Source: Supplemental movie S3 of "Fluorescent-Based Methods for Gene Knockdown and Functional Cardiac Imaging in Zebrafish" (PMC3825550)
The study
The authors inject zebrafish eggs at the 1–4-cell stage with a morpholino (MO) against cardiac troponin T (tnnt2a), together with a control MO carrying the red fluorophore lissamine (Lis-MO). Lissamine fluorescence is measured in each living embryo as an estimate of the MO dose received, and heart form and function are then examined. The embryos are poorly pigmented nacre mutants, used for their transparency.

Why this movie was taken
It belongs to the negative-control set for a splice-blocking tnnt2a MO used at 20 µM. This embryo received 20 µM control MO, which has no target in the zebrafish genome, with Lis-MO at 50 µM according to the methods. It is filmed at 60 h post-fertilization. Single bright-field panel of the pericardial area on an inverted microscope; no fluorescent marker is shown, so grey levels are transmitted light only. It is one of three control embryos; its lissamine level is not stated in the caption. Frame interval and scale are not given for this movie.

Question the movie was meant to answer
What do the form and movement of the heart look like in an embryo injected with the non-targeting MO?

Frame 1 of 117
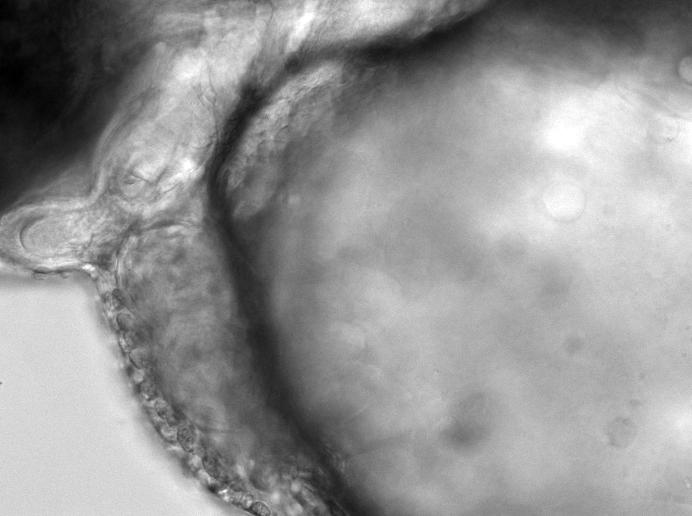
The heart of this 60-hour embryo sits in the pericardial cavity, between the jaw and eye on one side and the large yolk on the other. By this age a zebrafish heart has normally looped into two chambers: venous blood crosses the yolk into the thin-walled atrium, passes the atrioventricular canal into the more muscular ventricle and leaves through the outflow tract under the jaw. In each cardiomyocyte, calcium binding to the troponin complex frees actin for myosin. Cardiac troponin T, made from tnnt2a, anchors that complex to tropomyosin, and other work shows that its loss gives a silent heart, usually with pericardial oedema. The control MO has no target, so troponin T should be made and the heart should beat; the movie tests whether injection itself disturbs form or rhythm.

In this frame the pericardial region is compact: mottled tissue, probably heart wall and blood in the chambers, nearly fills the space between the beaded body wall and the yolk margin, with no large clear fluid space that would suggest oedema. The chambers overlap in transmitted light, so I cannot yet separate atrium from ventricle with confidence, and a single frame cannot show contraction or its phase.

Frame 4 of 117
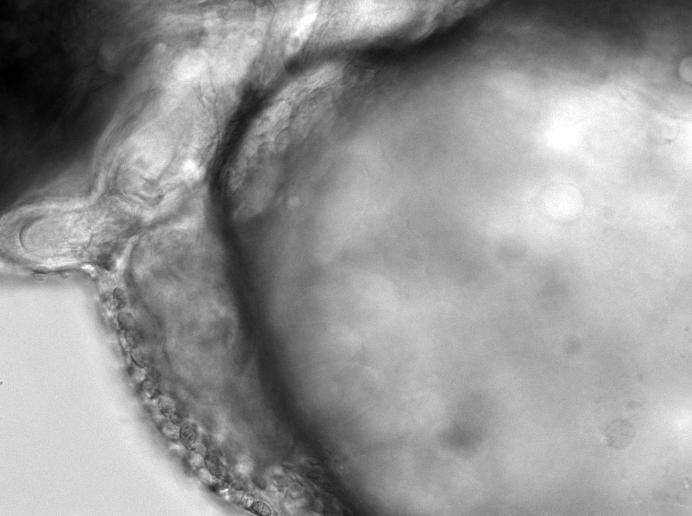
The heart is contracting: over three frames the chamber wall draws inward while the jaw and yolk edge stay almost fixed, so this is local muscle shortening, not embryo drift. The wall first lay close under the jaw and body wall. It then withdraws, leaving a thin clear cleft at the jaw corner that lengthens toward the far end of the heart by the current frame. The far end, beside the body wall, starts to retreat about a frame later. Midway along the outer margin a notch appears as the wall retracts, then becomes shallower. It could be the atrioventricular constriction, but tissue on both sides of it is shrinking, so it may equally be a fold in one contracting chamber, most likely the ventricle given its place under the jaw. Inside the rounded outline just beyond it, under the jaw, the pattern changes with every frame, probably because blood is being ejected through the outflow vessel.

Such shortening requires working thin-filament regulation, as expected if the control MO leaves troponin T intact. The cleft is space vacated by the wall, not oedema. Less than a clear full cycle is shown, so rhythm and rate remain open.

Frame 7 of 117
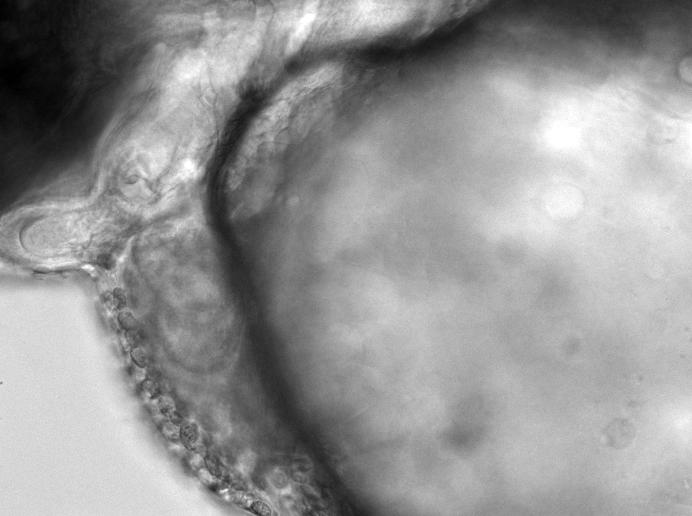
The heart completes its shortening in this beat, and the shape change is now clearest at the end of the chamber away from the jaw. That end was drawn out and ill defined. It rounds quickly into a compact dome with a clear double contour, then barely changes between the last two frames. The chamber is now roughly a third shorter along its long axis than when filled, which fits muscle shortening around a smaller lumen, followed by an end-systolic pause. A tilt of the chamber into focus could also sharpen the outline, and length in one plane is not ejected volume.

The dome and its jaw-side portion now read as one body, which favours one chamber over two. Under the jaw, broad curves give way to a small ring-like profile inside a rounded outline that itself hardly moves, so this is probably blood cells passing through the outflow vessel, not the vessel folding. At the venous end, rounded profiles come into view, possibly blood cells awaiting entry. The yolk edge and body wall stay still, confirming cardiac motion, but relaxation is not yet clear.

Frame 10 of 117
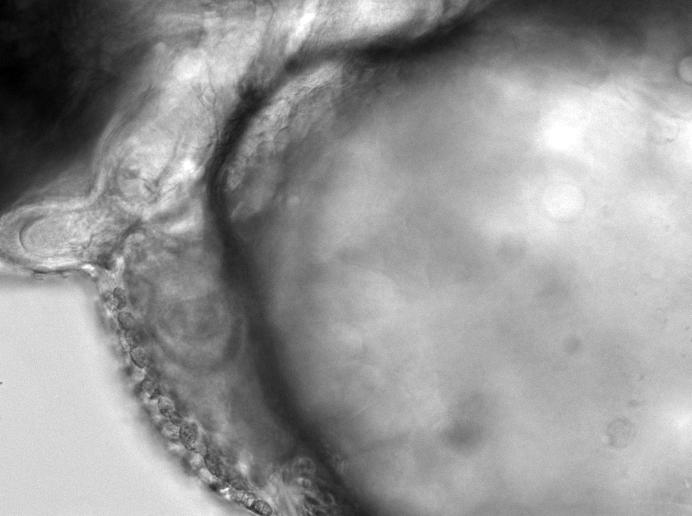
The heart stays compact and has probably stopped ejecting, so these frames look like the end-systolic pause and early relaxation. The dome's far end holds its place, and under the jaw the profiles in the outflow vessel, which had been changing with every frame, now come almost to rest, as blood cells would once ejection ends. The jaw-side outline has even begun to drift back toward the body wall.

The chamber still moves. On the yolk side the dome edge draws in slightly and its rim looks broader, while the jaw-side tissue pulls away from the jaw and yolk corner, widening the clear cleft there. Because the body-wall side moves outward at the same time, this reads more as the chamber being shifted or tilted than as further squeezing; a filling or contracting atrium behind it could do that, but no atrium can be separated.

Beyond the dome, short streaks appear briefly, probably fast blood cells smeared during the exposure, and the rounded profiles farther out rearrange into loops. This fits blood moving on the venous side, but I cannot follow single cells or their direction. Refilling is not yet clear.

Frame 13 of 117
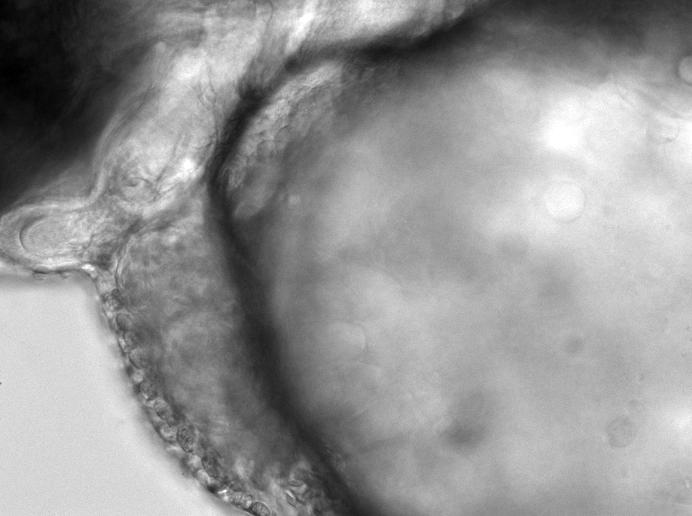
The heart now refills, the first clear filling in this movie. The compact dome loses its thick rim within one frame and widens toward the body wall and yolk. One frame later its end lies much farther from the jaw, as a thin, sharp contour beside the body wall. The jaw-side wall swells back in the same frames, closing most of the clear cleft, so both regions fill together as one chamber would. The wall must already be slack for this, with calcium probably gone from troponin so that tropomyosin again blocks myosin. The suddenness suggests that blood is pushed in, probably by the atrium; in zebrafish embryos the ventricle fills partly by early suction and partly by atrial contraction [PMC2773122]. The mottled interior that returns fits a blood-filled lumen.

Expansion is mostly over by the third frame. The far contour then fades and a faint arc crosses the midregion, perhaps overlapping chambers or the atrioventricular boundary. The dome's earlier stationary edge was only its contracted position, not a fixed apex. Contraction and refilling together show a working heart, as expected with the control MO, but not yet a steady rhythm.

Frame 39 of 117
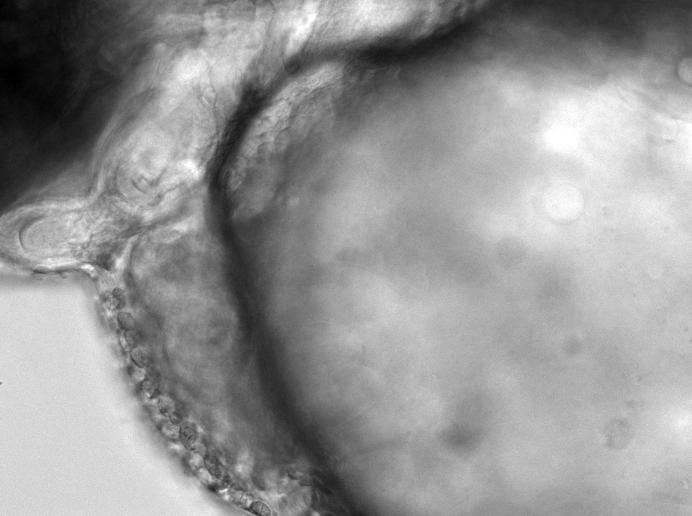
The heart keeps a regular beat, settling the rhythm question left open earlier. Its wall first withdraws from the jaw corner and body wall, and the far end begins to retreat about a frame later. Shortening takes about four frames and leaves a rounded dome, which persists for about four more; the chamber then swells back against the body wall in about two. Withdrawal begins again 11 to 12 frames after the previous one, and the filled heart matches its state two such beats before. Regular spacing fits pacemaker cells, which in zebrafish ring the venous pole [PMC3473062], triggering repeated calcium release and reuptake. Without a frame interval I cannot give beats per minute.

The jaw-side wall and the dome shorten and refill nearly together, with only a short lag, which suggests one chamber, probably the ventricle, rather than atrium and ventricle emptying in turn. In the current mid-contraction, a curved profile lies inside the outflow vessel under the jaw, probably blood cells being ejected, since such profiles move during each contraction and are nearly still while the dome persists.

The pericardial region stays compact, without obvious oedema, and contraction does not visibly weaken, as expected if the control MO leaves troponin T intact.

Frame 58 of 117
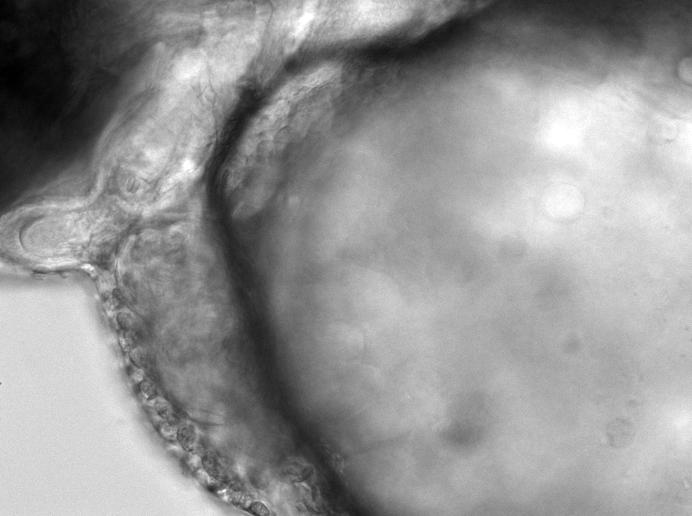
The heart keeps beating at the pace seen before: it is filled now, as it was 12 frames earlier, with the wall again lying under the jaw and the far end a thin contour beside the body wall. The difference from the last note's contraction is only one of phase.

Within this beat, the jaw-side wall withdraws first, the dome takes shape over about four frames and stays compact for about four more, and refilling then takes two to three. So the chamber rests small after shortening and fills late and abruptly, as a slack ventricle would if atrial contraction supplied most of the blood, although I cannot see the atrium do so. The jaw-side cleft is wide when the dome is most compact, and both regions then expand nearly together, which again leans toward one chamber, probably the ventricle. Yet the cleft narrows midway through the beat, so an overlapping atrium may contribute.

Under the jaw, profiles move through the rounded outflow vessel as the chamber shortens. A slit-like, oval profile then settles there and stays almost still through the compact phase and refilling. It is probably one or more blood cells left at rest when ejection stops.

No oedema or weakening has developed, as expected with the control MO.

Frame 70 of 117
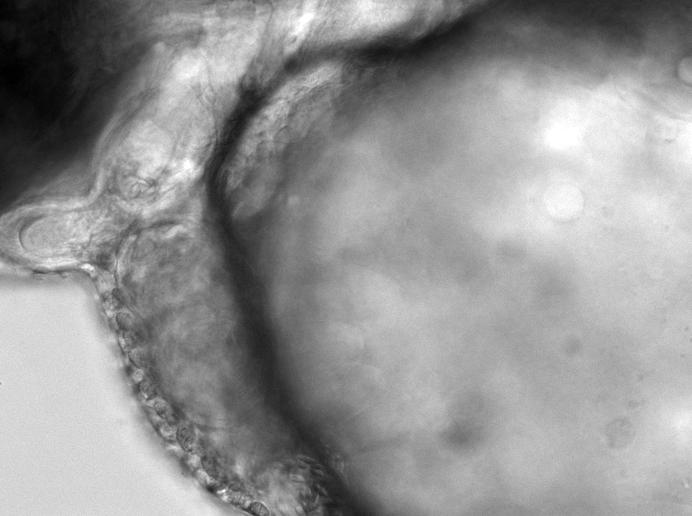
The heart keeps contracting and refilling without visible weakening, so the cardiomyocytes still work as expected with the control MO. The filled chamber first withdraws from the jaw corner, then its far end rounds into a dome. Once shortening is over, the dome's far end barely moves while the rim on its yolk side looks thicker and the jaw cleft widens. This repeats the first beat, so it is a regular part of the cycle and not a chance focal shift. It comes after the profiles in the outflow vessel have nearly stopped, so it is more likely a regular shift or tilt of the chamber than further ejection; true wall thickening cannot be told apart from a new viewing angle.

Refilling is abrupt again: within two frames the dome disappears and the jaw-side wall swells into a rounded lobe against the body wall. The heart is now close to, but slightly past, its earlier filled phase: the thin far contour is fainter and lies farther out, and an indentation separates this lobe from tissue beyond it. That may be the atrioventricular boundary, so my one-chamber reading remains tentative. Streaks at the venous end probably mark moving blood, though direction is unclear. The pericardial region remains free of obvious oedema.

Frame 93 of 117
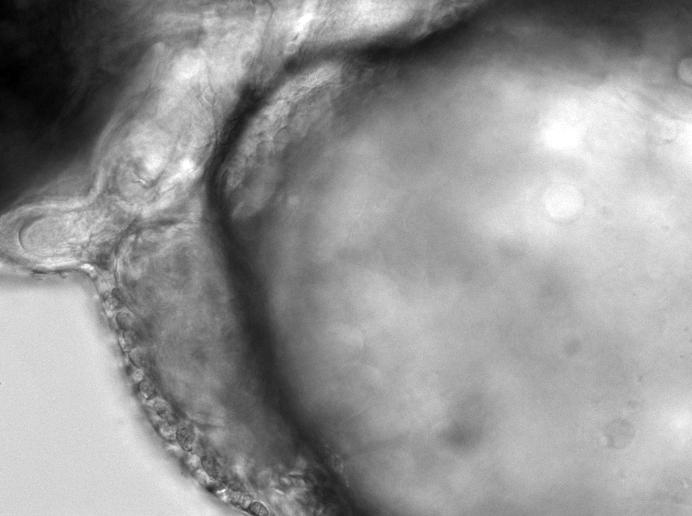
The heart has kept the same rhythm and stroke for about two more beats, so its pacemaker and contractile cells are not visibly tiring. The chamber is filled now, as it was 12 frames earlier, with its jaw-side wall again under the jaw; only the far contour is fainter.

Within the beat, a constriction forms midway along the body-wall side early in contraction. The region beyond it shrinks into the dome while the jaw-side part is still broad and keeps narrowing for about two frames more. The jaw cleft then becomes widest late, with the dome still compact, and refilling takes only two frames. Both sides of the constriction empty and refill in the same phase, which fits a wave of shortening within one chamber better than an atrium and ventricle alternating, although the constriction could still mark an overlapping boundary.

The profile under the jaw is slit-like in the filled heart too, and its form differs from beat to beat while the vessel outline stays the same. That fits blood cells coming to rest in new positions after each ejection.

The pericardium stays free of obvious oedema, as expected without troponin T knockdown.

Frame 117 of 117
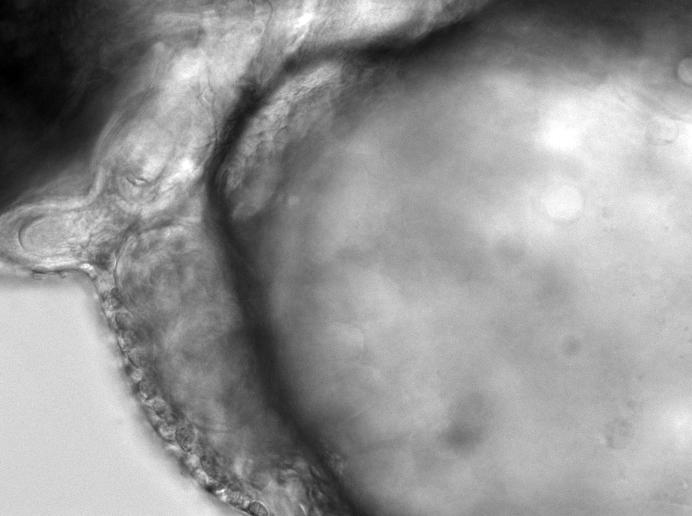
The heart completes two more beats and ends filled again, 12 and 24 frames after the same phase, so pacemaker timing and muscle shortening hold to the end of the movie. In the last beat the jaw-side wall withdraws first, then the body-wall side and far end, and shortening is over in about four to five frames. The dome then stays compact for about four frames before most refilling happens in two or three, probably as blood is pushed into a wall from which calcium has already cleared. Profiles in the outflow vessel under the jaw change quickly while the chamber shortens and hardly at all late in the compact phase and early in refilling, as expected if ejection stops before the dome lets go.

The jaw cleft opens early, narrows, then becomes widest late. The late step follows ejection and comes just before refilling, so it may reflect the atrium displacing the relaxed ventricle, but the overlapping chambers cannot be separated.

The resting profile in the outflow vessel differs from one filled heart to the next, again like blood cells left in new positions.

Steady beating without obvious oedema fits intact troponin T after non-targeting MO, although ejected volume and rate in beats per minute remain unmeasured.

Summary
The heart works as a muscular pump with a steady beat of about 11.6 frames, repeated ten times without visible weakening. Each beat has three parts. The chamber, most likely the ventricle, shortens over about four to five frames, losing roughly a third of its length as the jaw-side wall withdraws and the far end, about a frame later, rounds into a dome. It then stays compact for about four frames, and refills in about two. Frames 1, 70, 93 and 117 are filled or nearly so, frames 4 and 39 are mid-shortening, frame 7 is at the end of shortening, and frame 10 is late in the compact phase.

Under the jaw, small profiles move inside a fixed vessel outline while the chamber shortens and come nearly to rest late in the compact phase. They are probably blood cells in the outflow vessel, so ejection appears to stop well before refilling.

From other work, pacemaker cells ring the venous pole [PMC3473062] and trigger calcium release; calcium acts through troponin to let myosin pull on actin, and its removal permits relaxation. The movie shows the mechanical result, not calcium or troponin T. The yolk edge and jaw stay nearly still, so the heart itself is moving. Without a frame interval, beats per minute are unknown.

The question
After non-targeting MO, the heart beats regularly and forcefully enough to reshape its wall and probably drive blood into the outflow vessel, without obvious oedema. Two other 20 µM control-MO embryos of this study also beat rhythmically, about every 12 and 13 frames, whereas the 20 µM tnnt2a-MO1 embryo with high lissamine shows no rhythmic heart motion, as in tnnt2a mutants [PMC10801847]. So this injected embryo clearly does not have a silent, troponin-deficient heart. It answers the form question only partly: overlapping chambers hide the atrioventricular boundary, so looping, chamber size and atrial rhythm cannot be judged with confidence, and ejected volume was not measured. Without an uninjected comparison, subtle effects of injection cannot be excluded.

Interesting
First, the chamber stays small for about a third of each beat, with outflow nearly stopped for much of that time, then fills abruptly. Atrial contraction may supply most of the filling, since zebrafish embryos show both early suction and atrial filling [PMC2773122]; slow relaxation followed by rapid recoil is an alternative. I am confident of the timing, but not its cause. Fast light-sheet imaging of labelled myocardium and calcium, or delaying atrioventricular conduction, would separate them.

Second, the jaw cleft opens twice per beat: once as shortening begins, and again, wider, after ejection and just before refilling. The second opening may be the relaxed ventricle being displaced by the atrium. I am confident of the motion and unsure of the cause. Tracking both chambers in three dimensions would test it.

Third, each filling pushes the beaded body wall outward by a small fraction of a cell's width, most clearly toward the venous end, where the beads also look slightly sharper when the heart is contracted. The swollen heart may press on them, though light passing through the heart could mimic the change in sharpness. They might be hatching gland or pericardial lining cells. Confidence is good for the displacement and low for cell identity; cell-type and membrane markers, imaged before and during reversible cardiac arrest, would test both ideas.

